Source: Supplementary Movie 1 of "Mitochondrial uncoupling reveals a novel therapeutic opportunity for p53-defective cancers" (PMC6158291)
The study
The authors treat human HCT116 colon cancer cells, with or without the p53 gene, with niclosamide, an anti-tapeworm drug known to act as a proton carrier and mitochondrial uncoupler. They ask how the drug acts on cells and whether p53 status matters.

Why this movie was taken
It is one of a set comparing niclosamide, an inactive niclosamide analog, another uncoupler (FCCP) and solvent (DMSO) in both genotypes. By the supplement's list this one is HCT116 p53-/- cells with niclosamide; no label in the frames confirms this. Cells were loaded for 30 min with Fluo-4 AM (green, brighter when cytosolic calcium rises) and filmed live by fluorescence microscopy at 37 °C. Single panel, a small group of cells. By the methods, the drug is added 1 min after imaging starts; no mark of addition is known. The printed clock runs 00:00 to 10:00, probably min:s. The methods give one image every 10 s, but the file has about 301 distinct frames, so the true interval is unsure. Scale bar 20 µm.

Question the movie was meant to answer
Does cytosolic calcium signal change in these cells after the drug is added, and if so when and in which cells?

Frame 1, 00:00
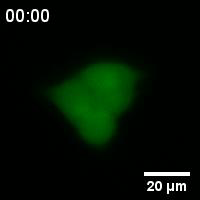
A small cluster of HCT116 colon cancer cells, probably three or four pressed together and about 40 µm across, is at its pre-drug baseline, since the methods place niclosamide addition at 1 min. The cells have trapped Fluo-4 after their esterases cleaved the AM ester, so brightness reports mainly free cytosolic calcium. Resting cells generally hold this near 100 nM, far below the millimolar level outside, because ATP-driven pumps push calcium out across the plasma membrane and into the ER. Mitochondria also take calcium up, drawn by the voltage across their inner membrane.

Niclosamide carries protons across that membrane and should collapse the voltage. Mitochondria could then release calcium or stop buffering it, and falling ATP could slow the pumps. The movie tests whether cytosolic calcium changes as a result, here probably in cells lacking p53.

For now the cells show dim, diffuse Fluo-4 signal with no flash or local hot spot, which fits resting calcium, though one frame cannot show stability. The slightly stronger signal in parts of the upper and lower cells may reflect cell thickness or dye loading, because single-wavelength Fluo-4 does not give absolute calcium. Out-of-focus light blurs the borders between cells, so assigning signal to individual cells will be approximate.

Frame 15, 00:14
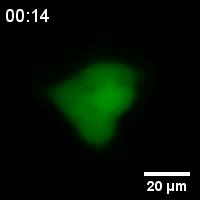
One cell on the right flank of the cluster, just below the upper cell, is in a cytosolic calcium rise that was already under way when filming began. Its Fluo-4 signal climbs from the very first moments, gaining about a third by 00:12, then steps up sharply by 00:14 across roughly 15 µm. Its neighbours brighten only slightly, partly perhaps from its out-of-focus glow. The cluster outline barely moves, so a shape or focus change is an unlikely cause.

A slow creep followed by a jump within seconds suggests regenerative release: in many cells, a little calcium sensitises ER IP3 receptors, which then open together. Entry through the plasma membrane or mitochondrial release could look the same here.

If the clock and methods are right, niclosamide is not yet present, so this is probably spontaneous activity or a response to handling. The companion solvent film of the same genotype supports that: there too, a single cell starts to fire within the first 20 seconds. A later rise therefore cannot automatically be credited to the drug.

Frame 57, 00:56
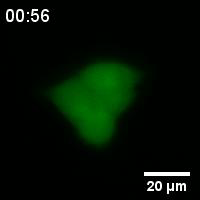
The right-flank cell completes a calcium transient and clears it. Its Fluo-4 signal holds a plateau from about 00:20 to 00:32, falls steadily through 00:36 and 00:42, has almost merged with its neighbours by 00:48, and by 00:56 is slightly dimmer than the upper and lower cells. That recovery makes lasting membrane leak or failed calcium pumping unlikely in this cell. Release or entry has probably shut off, letting SERCA pumps refill the ER and plasma-membrane pumps export the rest, with mitochondria perhaps taking up a share. Bleaching or dye loss would not explain the fall, since the neighbours keep their signal.

No neighbour fires in turn, so the signal stays essentially within one cell; the lower cell gains only about a tenth as the right-flank cell recovers. Gap-junction coupling may be weak here, or too little messenger may have crossed to trigger release next door.

By the methods, niclosamide is still seconds away, so this single, self-limited transient probably belongs to the baseline. A drug effect would be more convincing if it were larger, longer or shared by several cells.

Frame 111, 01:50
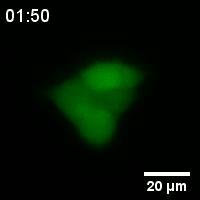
The upper cell now begins a slow, modest rise in cytosolic calcium. Its Fluo-4 signal is nearly flat until about 01:14, edges up by 01:24, climbs more clearly through 01:32 and 01:40, then changes little by 01:50, about a sixth above its level at 01:00. This gradual ramp differs from the right-flank cell's earlier jump, and suggests a small excess of leak or entry over removal rather than explosive ER release.

The whole cluster jolts sideways by about 0.4 µm at 01:02, as the solvent film also does, so fluid was probably added then, on schedule. The rise thus follows the likely addition, and could come from mitochondria losing voltage and buffering less calcium. But an uncoupler should reach all these cells together: in the companion film with FCCP, every cell rises within seconds of 01:02, whereas here only one does, slowly. In the solvent film, single cells also rise at scattered times. A spontaneous event is therefore at least as likely.

The right-flank cell keeps dimming until roughly 01:12 and stays the dimmest part of the cluster's middle, so its pumps were still clearing calcium after the addition, with no sign yet of a cluster-wide pump failure.

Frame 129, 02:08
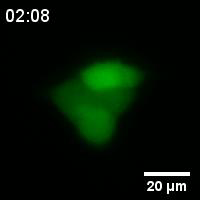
The upper cell keeps accumulating cytosolic calcium, so its levelling near 01:50 was only a pause, while the left cell now loses calcium. Fluo-4 in the upper cell changes little until about 01:56, then climbs through 02:00 and 02:04 and is clearly highest by 02:08. The thick central body and the dimmer end toward the right brighten in the same proportion, with no visible wave crossing the cell, so calcium appears to be rising throughout it.

The climb has now lasted close to a minute without the abrupt jump of the right-flank cell, which suggests that calcium supply is steadily outpacing removal. Resting mitochondria generally hold little free calcium, so if niclosamide has uncoupled them, their release alone may not sustain this; ER leak or entry from outside probably contributes.

The left cell dims by roughly an eighth over the same seconds, evenly across its body while its edge stays in place, so its removal briefly exceeds supply. Uncouplers can acidify the cytosol and weaken Fluo-4's calcium binding, but a shared acid load would be expected to dim the lower and right-flank cells too, and these stay nearly flat. Touching cells moving in opposite directions look more like independent calcium activity than one common response.

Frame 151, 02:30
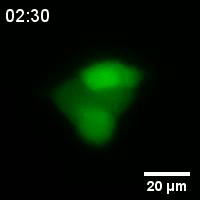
The lower cell now joins the upper one in a slow cytosolic calcium rise. Its Fluo-4 signal is nearly unchanged until about 02:16, then climbs gradually from 02:20 to 02:30 across its whole rounded body, with no jump or visible wave. The upper cell keeps rising too, mostly up to about 02:20 and more slowly after that.

The left cell, in contrast, reaches the bottom of its fall at about 02:16, having lost roughly a fifth of its signal in half a minute, and stays low. The right-flank cell gains only the little that glow from its neighbours could give it. The two rising cells lie at opposite ends of the cluster with these quiet cells between them, so calcium probably did not pass from cell to cell.

Either a shared cause acts after different delays or each cell is active on its own. The companion films favour the second reading: FCCP makes all the cells rise within about six seconds of each other, while cells given only solvent rise one after another, as here. If mitochondria are uncoupled in all four cells, differences in stores, ATP reserve or pump capacity would have to explain delays of a minute or more.

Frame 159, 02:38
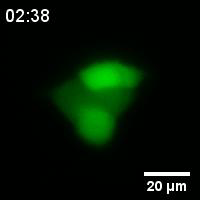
The upper and lower cells both keep gaining cytosolic calcium, so in each of them supply still exceeds removal. Fluo-4 brightens in small steps from 02:30 to 02:38 in both cells, and the upper cell, which slowed after 02:24, is climbing again. Neither cell shows a jump or a travelling front, which fits sustained leak or entry, or pumps that are falling behind, better than one burst of ER release. Fluo-4 alone cannot separate these.

In the upper cell the thick central body and the dimmer end toward the right gain in nearly the same proportion. The body adds more signal only because it starts brighter, so the two most likely belong to one cell of uneven thickness with one shared calcium level.

The left and right-flank cells remain dim. If niclosamide has uncoupled their mitochondria too, their remaining pumping and buffering are probably still enough to hold calcium down.

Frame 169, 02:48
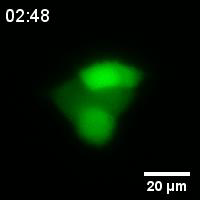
The upper cell is still accumulating cytosolic calcium and pulling further ahead of the lower one. Its Fluo-4 signal barely changes to 02:40, then steps up through 02:44 and 02:46 to its highest level yet at 02:48. The central body and the end toward the right again rise in the same proportion, by about an eighth, as expected of one cell sharing one calcium level.

The lower cell gains only about half as much in proportion, so its supply and removal of calcium are probably closer to balance. If niclosamide has uncoupled both cells, the upper one may have a larger leak or entry, or weaker pumping; unequal dye loading could also exaggerate the gap in brightness.

The left and right-flank cells stay essentially flat, so the response still involves only part of the cluster. The upper cell's body is nearing the top of the display range, so a later plateau there could be clipping rather than calcium levelling off; its dimmer end is the safer guide.

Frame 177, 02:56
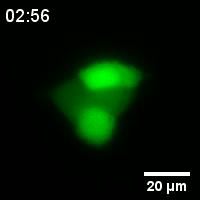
The lower cell is now gaining cytosolic calcium faster than the upper one, so the near-balance I inferred there at 02:48 was only a pause. Its Fluo-4 signal rises modestly by 02:52 and more by 02:56, about a fifth in eight seconds, across the whole rounded body and without a visible wave. Both responding cells therefore climb in steps, perhaps because small bursts of ER release or entry add to a steady leak, or because pumping falters as ATP drops.

The upper cell is slowing. Its central body brightens only a little and is just touching the display limit, but its dimmer end, well below that limit, has almost stopped rising too, so calcium really is levelling off there.

The right-flank cell also brightens slightly, by about what glow from its two bright neighbours would add. The left cell changes less. Neither needs a calcium rise of its own to explain this.

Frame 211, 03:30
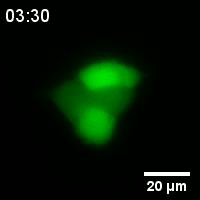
The upper and lower cells pass their calcium peaks and begin a partial recovery, so removal now slightly exceeds supply in both. Fluo-4 in the upper cell stays near its maximum until about 03:12, then falls gradually by 03:20 and further by 03:30; its unclipped end shows a true peak near 03:10, about 2.4 times its opening level. The lower cell peaks at about 03:05, near twice its opening level, and falls back at a similar relative pace. Both remain well above their starting levels.

Their pumps therefore have not failed outright. Glycolysis could supply the ATP if niclosamide has uncoupled the mitochondria, as it does for the plasma-membrane calcium pump in highly glycolytic pancreatic cancer cells (PMC4598988). Alternatively, ER stores may be running down or entry may be closing. Cytosolic acidification by the uncoupler could also weaken Fluo-4 and mimic part of the fall. Bleaching or focus drift is less likely, since the left cell keeps its signal.

The right-flank cell holds steady although the glow reaching it from both neighbours is shrinking, so it is probably starting a small calcium rise of its own, hidden by their decline.

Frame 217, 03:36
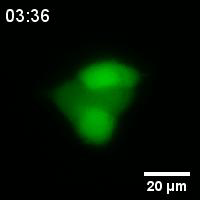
The upper cell continues to clear cytosolic calcium, and it does so faster than the lower cell. Its Fluo-4 signal falls steadily from 03:30 to 03:36, by about an eighth, in the thick central body and the end toward the right alike, while the lower cell loses rather less. The two are converging, but both stay well above their starting levels.

A faster fall from a higher level fits pumps that work harder as calcium rises: in many cells, calcium-bound calmodulin activates the plasma-membrane pump. Supply may also be dropping more in the upper cell, and Fluo-4 cannot separate the two.

The left and right-flank cells hold or slightly gain signal, even though less glow now reaches them, so calcium is probably edging up in the right-flank cell while it falls next door. Acidification from an uncoupler should weaken Fluo-4 in all the cells if niclosamide reaches them equally, so this makes it less likely as the main cause of the fall. Calcium removal therefore still seems to be working more than two minutes after the planned addition.

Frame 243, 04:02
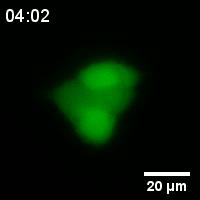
The right-flank cell's slow rise in cytosolic calcium now becomes plain, and the left cell recovers from its earlier dip by a similar proportion. Fluo-4 in the right-flank cell edges up from about 03:44 and is clearly stronger by 03:58 to 04:02, with no jump like its first transient. Glow is a poor explanation, because the upper cell beside it is dimming. The right-flank cell therefore still has calcium to draw on, from refilled ER, mitochondria or outside. The left cell is only just above the level it held at the start, so this may be a return to its own baseline rather than a new response.

The upper cell keeps clearing calcium until about 03:58, then levels off near the lower cell, which slips until 03:50, makes a small brief rise to 04:00 and ends little changed. Both stay above their starting levels, so supply and removal may be balancing at a higher set point, as expected if a leak or entry persists or mitochondrial buffering is reduced.

The opposite trends in neighbouring cells argue against bleaching or a focus shift. Cells taking turns is also what the solvent film shows, so the sequence itself does not point to niclosamide.

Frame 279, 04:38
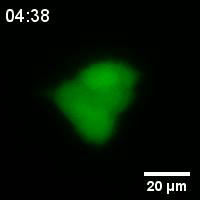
The left cell now fires a clear cytosolic calcium rise, while the lower cell clears much of its own. Fluo-4 in the left cell creeps up until about 04:22, then gains nearly a fifth within some eight seconds and holds to 04:38. The part bordering the lower cell gains as much as the outer body, so the whole cell rises together. The step is quick enough to suggest a burst of release or a channel opening rather than a slow loss of buffering. The right-flank cell also keeps rising gently.

The lower cell dims from 04:02 to about 04:22, then rebounds by about a seventh as the left cell steps up, and starts down again by 04:38. The balance at a higher set point that I suggested at 04:02 did not last there. Its pumps evidently still work, or its supply is fading. The upper cell nearly holds.

The left and lower cells touch, so their near-simultaneous upswing could reflect some messenger passing through junctions, with glow adding a part; chance coincidence is also possible. All four cells have now risen since the planned addition, but one after another. Cells in the companion solvent film do this as well, so it does not by itself favour niclosamide.

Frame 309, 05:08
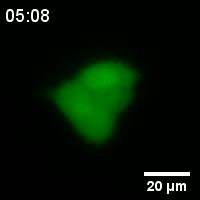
The lower cell resumes clearing cytosolic calcium after its brief rebound, and the right-flank cell starts to lose its gentle rise. Fluo-4 in the right-flank cell crests at about 04:40 and then slips steadily, by about a tenth. In the lower cell it falls gradually from about 04:48 and is clearly weaker by 05:08, while the upper cell slips only slightly and remains the brightest.

The left cell holds its calcium rise and adds a little. Its part next to the lower cell stays bright as the lower cell fades, so that signal belongs mainly to the left cell itself. A cell that holds while three others dim also argues against bleaching as the main cause.

Each cell thus seems to run its own slow rise and partial recovery. If niclosamide still has the mitochondria uncoupled four minutes after its planned addition, pumping evidently continues, perhaps on glycolytic ATP, or calcium supply is fading.

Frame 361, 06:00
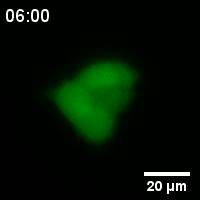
The right-flank cell keeps clearing cytosolic calcium while the left cell's slow rise reaches its crest. Fluo-4 in the right-flank cell falls gradually through about 05:44, then nearly levels, leaving it again the dimmest. The left cell gains modestly across its body until about 05:34 to 05:44, then slips slightly by 06:00. The upper cell nearly holds before dimming a little late, and the lower cell changes little overall, so its clearance has paused again.

All four cells have now risen and either peaked or begun recovering, each on its own schedule. If niclosamide still has their mitochondria uncoupled, the extra calcium supply is probably transient, as when a limited store empties, or the pumps have caught up with it.

The slight late dimming in the left and upper cells together could include some bleaching or cytosolic acidification, but the earlier opposite trends in the left and right-flank cells require separate calcium changes.

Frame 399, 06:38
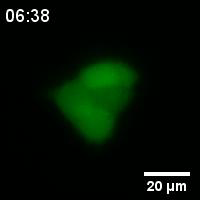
The left cell now clears much of its cytosolic calcium, the last of the four to do so. Its Fluo-4 signal is still high at 06:06, then falls steadily through 06:12 to 06:24 and more slowly to 06:38, almost back to the level it held when filming began. The upper and lower cells hold nearly steady, so bleaching, focus drift or a general acidification cannot explain the fall, and the late dimming I noted at 06:00 was probably not mainly bleaching.

The border with the lower cell loses nearly as much signal as the outer body and likewise returns almost to its starting brightness. It only looks less faded because it was brighter from the start, probably where the cells are thicker or overlap, so the change there is still the left cell's.

Pumping evidently still works in this cell more than five minutes after the planned niclosamide addition, perhaps as its extra supply shuts off. The upper cell stays the brightest, which suggests a lasting balance at higher calcium, though thickness and dye loading may exaggerate the difference.

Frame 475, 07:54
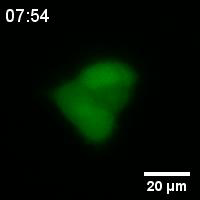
All four cells settle close to a steady cytosolic calcium balance, with supply and removal roughly matched, but the lower cell still makes one small rise. Its Fluo-4 signal climbs by about an eighth from 07:20 to 07:30 across its body and is back down by 07:44, while the upper cell does not follow. This is probably a weak burst of release or entry that the pumps clear within seconds.

The left and right-flank cells end near where they began. The upper cell makes an even smaller bump at about 07:04, then settles a little lower by 07:20 and remains the brightest. A step down after a bump looks more like residual clearance than bleaching.

If niclosamide is still present and uncoupling the mitochondria, as the methods imply, the cells can evidently hold calcium nearly steady without normal mitochondrial buffering, probably with pumps running on glycolytic ATP. There is no runaway overload, but small separate events continue. Steady Fluo-4 does not show that the mitochondria have recovered, because the dye reports mainly cytosolic calcium, not their membrane voltage.

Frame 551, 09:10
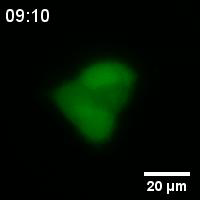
All four cells hold the steady cytosolic calcium balance they reached earlier, apart from a slight flicker in the right-flank cell. At 08:22 its Fluo-4 signal steps up by somewhat under a tenth within two seconds and fades over about ten, centred on that cell, so it is probably a very small calcium release that the pumps clear at once. Other differences between 07:54 and 09:10 are no larger than the flicker between moments. The upper cell stays the brightest and does not dim further, so its earlier decline was more likely the tail of calcium clearance than steady bleaching.

The planned niclosamide addition is now some eight minutes past. If the mitochondria are still uncoupled, the pumps are probably matching a steady leak without much mitochondrial help, and can still absorb a small extra load. The cells also keep their dye and their outlines, so there is no sign of plasma-membrane rupture or terminal calcium overload on this timescale. Slower damage could still follow, and Fluo-4 would not show it yet.

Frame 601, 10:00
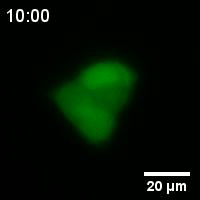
The upper cell probably begins a second, very small rise in cytosolic calcium as the recording ends, while the other three keep supply and removal balanced. Its Fluo-4 signal changes little until about 09:28, edges up by 09:36 to 09:44 and stays nearly a tenth higher to 10:00, mostly in the thick central body. The steady neighbours make a lamp or focus change less likely, but the movie stops before showing whether it continues. A persistent leak or entry may be nudging past the pumps again, or refilled ER may be releasing a little, as in the small late events in the lower and right-flank cells.

Overall, every cell's cytosolic calcium rose after the planned niclosamide addition, upper first, then lower, right-flank and left, with at least partial recovery. That is compatible with uncoupled mitochondria disturbing calcium handling, but the timing does not single it out. The companion uncoupler film (FCCP) and the one of niclosamide in cells with p53 show all cells rising nearly together, whereas the solvent film of this genotype shows cells firing one at a time before and after 01:00, as these do. Crediting the drug, or p53 loss, from this movie alone is not justified.

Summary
HCT116 cells keep cytosolic calcium low with ATP-driven pumps, helped by mitochondrial uptake that depends on membrane voltage. Niclosamide should collapse that voltage, so calcium could rise through mitochondrial release, lost buffering, slower pumping, ER leak or entry. The right-flank cell was already in a calcium transient when filming began; it reached its plateau by 00:20 and mostly cleared by 00:56. A small jolt of the whole cluster at 01:02 probably marks the addition. Slow rises followed: upper cell from about 01:14 and lower from 02:16, peaking near 03:10 and 03:05 at about 2.4 and 2 times their opening levels; right-flank, probably from 03:20 under its neighbours' glow and plainly from 03:44, cresting near 04:40. The left cell first lost a fifth of its signal from about 01:44 to 02:16, slowly regained it, stepped up at 04:22 to 04:30 and crested near 05:40. Each then cleared calcium, so pumping had not failed outright. From about 06:40 supply and removal roughly balanced, with only small brief events, in the lower cell at 07:30 and the right-flank cell at 08:22. At 10:00 the left and lower cells were near their starting signal and the right-flank cell near its level after the first transient. The upper cell stayed about a third above its own start and may have been rising again slightly.

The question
Partly. Cytosolic calcium does change after the planned addition, in all four cells but at different times. The upper and lower cells change most; the left cell is raised at 06:00, when the lower has largely recovered and the upper partly; the right-flank rise is weakest. By 10:00 only the upper cell remains clearly raised. The movie does not show that niclosamide caused this. In the companion films, FCCP makes all measured cells of this genotype rise within about six seconds of each other, just after 01:02, and niclosamide in p53+/+ cells makes them rise within about twelve seconds, near 02:00. Here the cells rise one at a time over more than two minutes, and one fired before the addition. The solvent film of this genotype shows the same one-at-a-time activity, before and after 01:00. Published work does find raised Fluo-4 signal in HCT116 cells of both genotypes after 16 h of niclosamide (PMC8508655), so a drug effect is plausible, but four cells cannot separate it from spontaneous activity. Fluo-4 also cannot identify the calcium source.

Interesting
First, the spread in timing. If the uncoupler reaches all cells at once, the stagger means either unequal sensitivity or spontaneous firing that the drug may at most modulate. The stagger is clear, its cause uncertain. Onset times in many cells per condition, with a mitochondrial voltage dye to show when each cell is uncoupled, would decide.

Second, the right-flank cell made a fast transient first and a slow, weak rise later. Two calcium sources may be involved, or partly emptied stores may have blunted the second rise. The different kinetics are clear, the cause a guess. IP3-receptor block, calcium-free medium and an ER calcium sensor would separate these.

Third, the cells recover although the drug is presumably still present. Glycolytic ATP may sustain pumping, as it does for the plasma-membrane calcium pump in highly glycolytic pancreatic cancer cells (PMC4598988). Against this, niclosamide acidified macrophages and suppressed their glycolysis over hours (PMC6318214). Supply may simply run out, or the rises may be ordinary self-limiting transients. Blocking glycolysis while imaging ATP, pH and calcium would test this and expose acid effects on Fluo-4.

